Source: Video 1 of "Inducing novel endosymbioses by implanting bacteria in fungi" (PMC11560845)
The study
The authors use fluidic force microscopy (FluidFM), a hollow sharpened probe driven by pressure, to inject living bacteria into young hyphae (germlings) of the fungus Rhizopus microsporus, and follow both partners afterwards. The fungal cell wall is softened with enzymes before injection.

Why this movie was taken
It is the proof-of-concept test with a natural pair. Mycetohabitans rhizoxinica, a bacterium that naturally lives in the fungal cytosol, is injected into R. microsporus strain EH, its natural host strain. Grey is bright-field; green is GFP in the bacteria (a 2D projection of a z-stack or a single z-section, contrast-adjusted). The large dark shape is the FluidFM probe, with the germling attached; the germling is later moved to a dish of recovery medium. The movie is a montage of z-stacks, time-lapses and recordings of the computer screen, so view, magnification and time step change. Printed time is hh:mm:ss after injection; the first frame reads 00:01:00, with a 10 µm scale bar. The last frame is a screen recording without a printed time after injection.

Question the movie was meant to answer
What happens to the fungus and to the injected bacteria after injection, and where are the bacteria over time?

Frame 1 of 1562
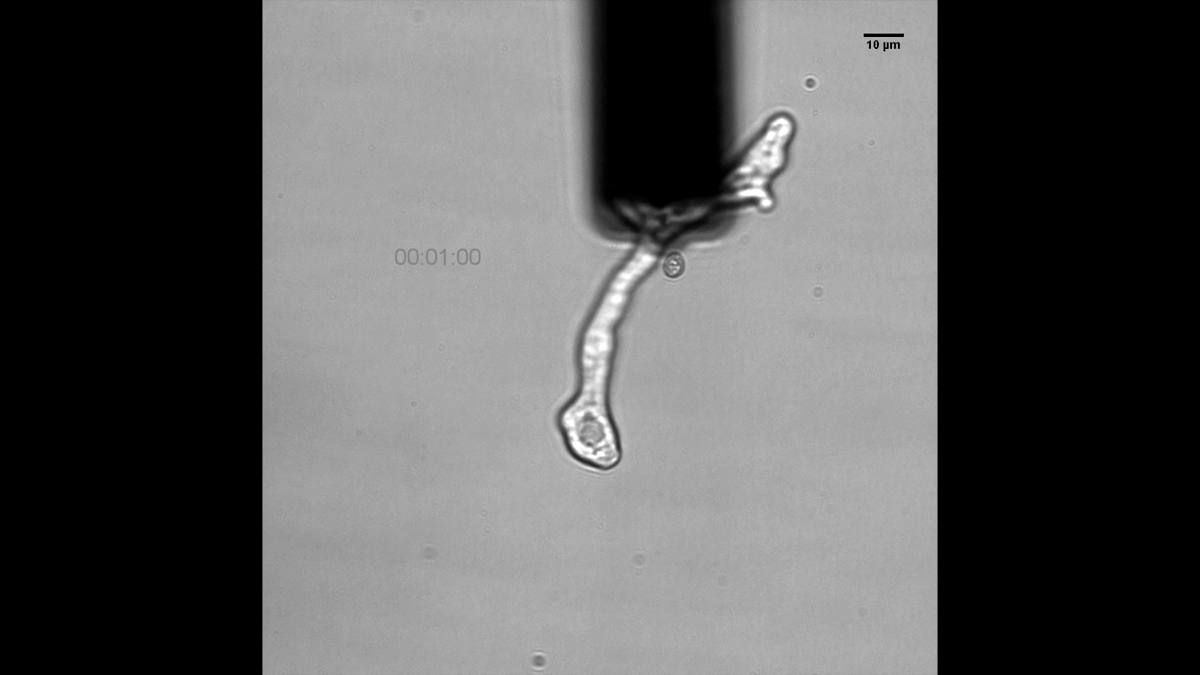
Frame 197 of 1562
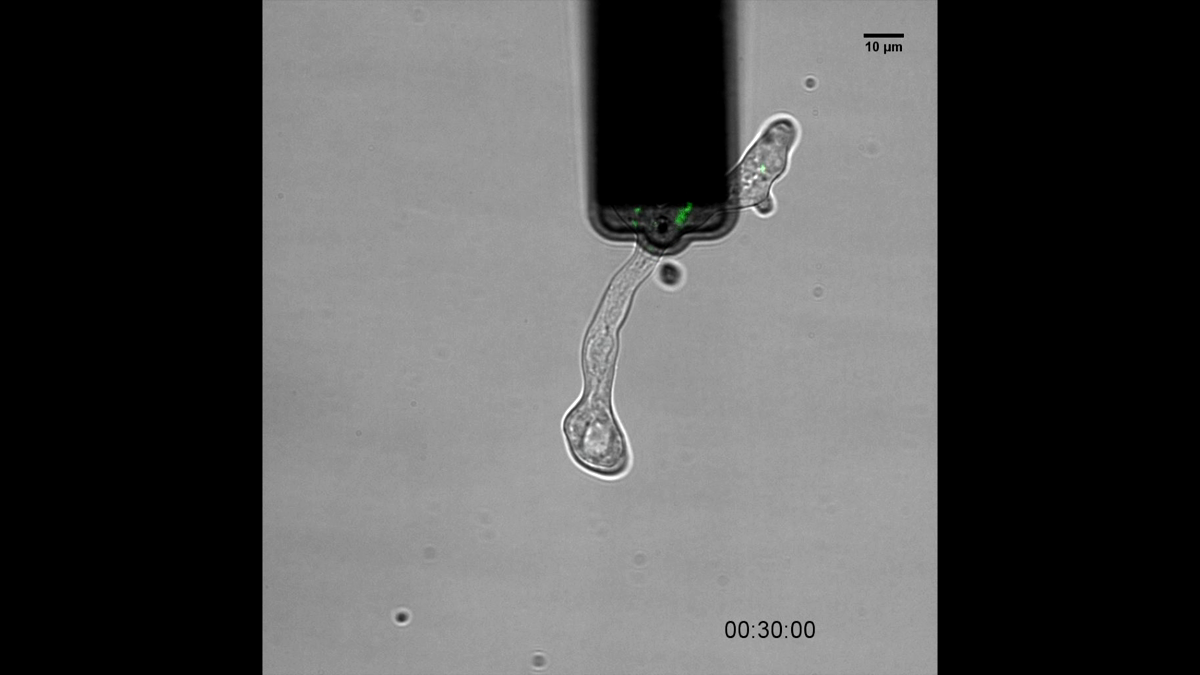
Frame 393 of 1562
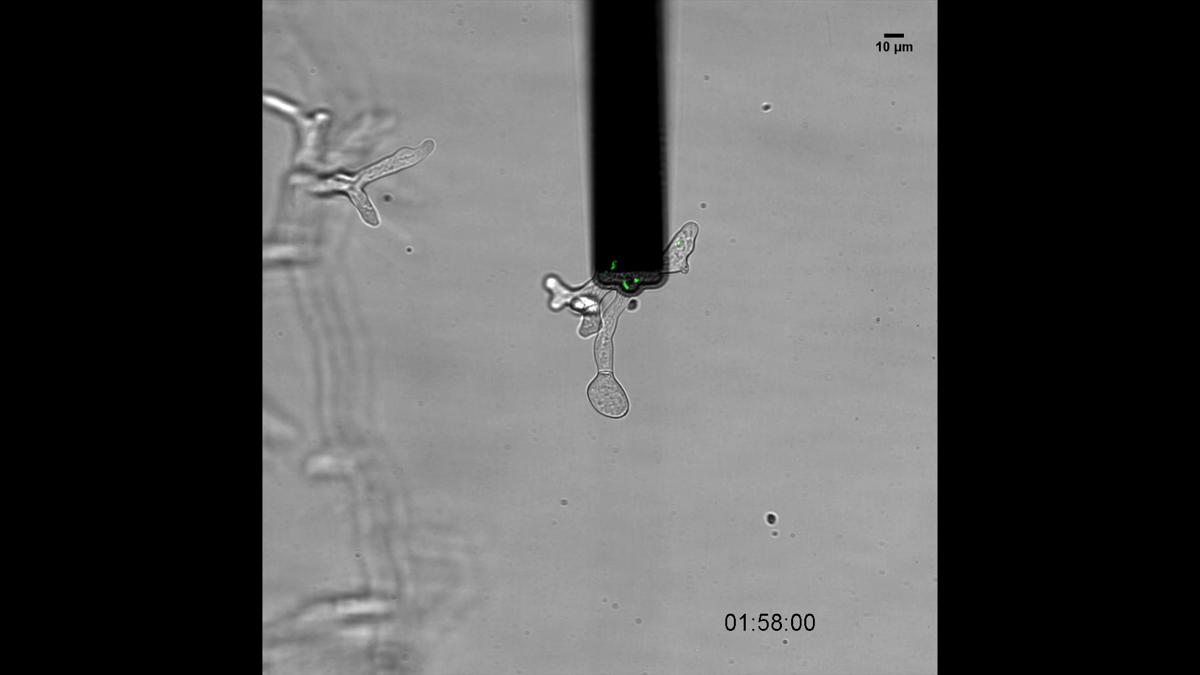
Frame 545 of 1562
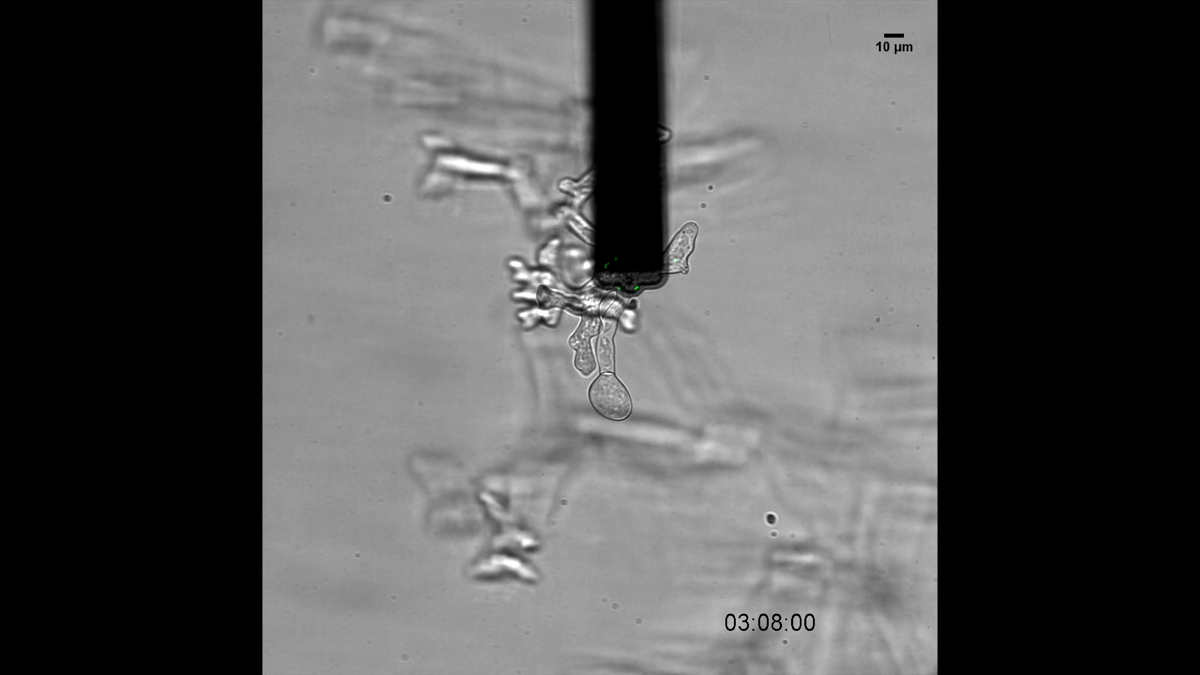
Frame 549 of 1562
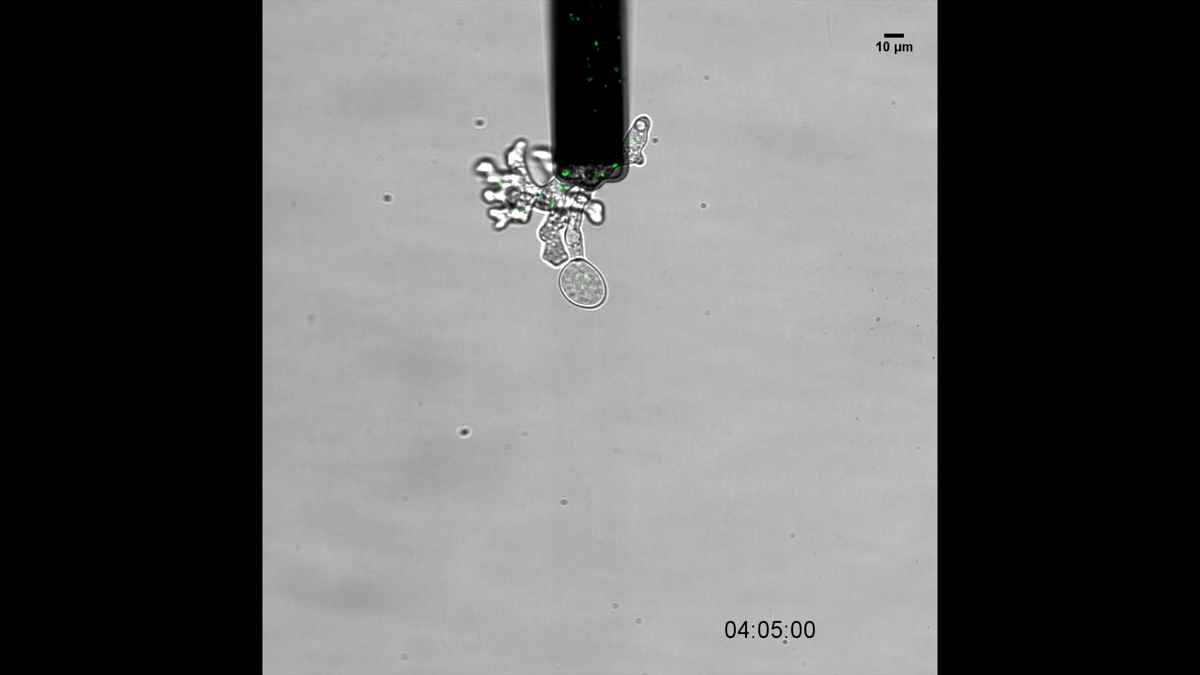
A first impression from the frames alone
A cross-wall closes off the swollen end within minutes, with GFP-labelled bacteria recorded on both sides. Seen: no cross-wall at about 41 min, faint by 45, distinct by 48. A faint GFP spot is in the swollen end before and during closure, and signal is also in the arm. Established: healthy vegetative hyphae of this fungus are largely septum-free, and septa are reported around symbionts lacking certain effectors. Inference: here the septum does not kill or immobilise the enclosed bacterium, since it roams for hours. It may be a wound barrier that saves an intact compartment and sets a bottleneck of one or two founder bacteria. The long delay after puncture is unexplained. Enzyme treatment or the bacteria themselves could be the trigger.

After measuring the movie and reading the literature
Punctured fungus builds cross-walls in itself
About 45 minutes after a needle injected bacteria into one normally undivided fungal cell, a cross-wall formed with bacteria on both sides; 3 of 4 filmed injected cells built such a wall, two of them closing off a part with no visible bacteria, which fits wound repair better than a response to bacteria, though no injection without bacteria was filmed.

The needed controls come first: none of these movies shows a puncture without live bacteria, enzyme treatment alone over the same hours, or a dye test of closure. What causes the wall is therefore inferred.

The wall itself is real. Rhizopus hyphae are normally undivided. In this germling, material runs through the neck between arm and swollen end at 0:40-0:43. At 0:45 a thin line spans the neck and by 0:48 it is plain, with contrast rising from 12 to 58 grey levels. It stays fixed until 3:08, about 48 um from the probe apex. GFP is on both sides: in the arm throughout closure, and in the swollen end in 57 of 108 frames, never two spots at once, against 0 of 108 in an equal background box. A spot was at or near the neck just before closure. Spots are missed in many frames, so a strict count of one is not proved.

Three of four filmed injected cells built a wall. In Video 7, the same bacterium in the other strain, a wall appears in the outer arm at 0:36-0:41 and a second is at the neck by 0:58, on either side of the probe. In Video 6, with E. coli, wall stain at the neck rises from 5-12 to 27-34 between 2:30 and 3:05, and the swollen end regrows. In both, the swollen end that is shut off shows no bacteria. No such wall is seen early in these cells, although all had already been in softening enzymes. Injury fits best, at about 70%; a response to bacteria elsewhere in the cell is not excluded.

Some results go against a stronger claim. Video 5 gives only a partial ingrowth, and its swollen end enlarged before that. So although the swollen end in the main movie grew by about a quarter, mostly after its wall, I do not claim that the wall restored pressure or saved the compartment. Delays range from about 40 minutes to nearly three hours.

The paper half-reports this: its legend mentions an inactive compartment and one with a single bacterium that grows, without showing how they separated. Its text says M. rhizoxinica in strain NH induces no septa, while Video 7 shows two walls, probably of a different kind from the septa meant. Wound septa are known in the genus: R. stolonifer places one about 69 um from a laser wound. What is left as new is the minute-scale timing in one cell and one case in which the wall divided the injected bacteria.

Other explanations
(a) Response to bacteria, as the authors describe for dense E. coli: about 15%, alone or with wounding. For: every injected cell had live bacteria. Against: few bacteria here, the bacterium enclosed in Video 1 persists, and 2 of 3 walled cells close off a part without visible bacteria. A wall could still protect a clean part from bacteria elsewhere, so this is not excluded.
(b) Delayed effect of enzyme, osmotic stress or medium change without puncture: about 10%. For: all germlings were treated. Against: no wall early in the 3 walled cells, and Video 7's walls lie on either side of the probe. Untested without enzyme-only movies.
(c) Developmental septum at the spore neck: about 3-5%. Against: the outer-arm wall of Video 7, and none clear in Video 4. Two of the three cells have only a neck wall, which keeps this open.
(d) Fold, particle or focus artefact: under 2%; the line is fixed for over 2 h while particles drift past.
(e) Separate question: complete seal or porous septum? Untested; detection gaps in GFP leave it open.

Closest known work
Nearest: PMC7138781 (passages read), laser wounding of Rhizopus stolonifer: after apical injury the hypha places a septum 69 +/- 13 um from the wound whenever growth resumes by new branches under it; septa are not a prerequisite for continued growth but contribute to survival. Same: new septum tens of um from a wound in a coenocytic Rhizopus, with regrowth behind it. Differs: species, laser versus probe, no bacteria. Left as new: the minute-scale timing in one cell, and the partition of injected bacteria.
PMC10746252 (passages read): septa in R. microsporus carrying MTAL2- or MTAL3-deficient M. rhizoxinica, citing trapping and death of MTAL1-deficient bacteria; none with the awr mutant. Same fungus and bacterial species; differs in effector mutants and no puncture.
PMC11560845 (source, passages read): E. coli septa.
PMC2695808, PMC5656841, PMC5745230 (search listing only): plugging of existing septal pores, a different mechanism.

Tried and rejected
Drifting dark particle (frames 232-268) as source of the line: rejected. 'The wall restores turgor': dropped, because Video 5's swollen end enlarges before any ingrowth. Its outlines from frame 246 on include halo or arm (solidity about 0.77) and were not used. In Video 6 the bright-field scan barely separates wall from control texture (about 50-65 against 40-54), and only calcofluor shows a step; calcofluor dips to 14.6 at frame 176. Early Video 7 line contrast of 14-26 at 0:15-0:31 comes from the probe edge, so only the rise to 54-65 is used. Main-movie outlines after about frame 427 that merged neighbouring hyphae were dropped. The Video 7 scale bar was not recovered, so no distances there. Searches found no recording of septum closure after puncture in Mucorales; titles and abstracts only.

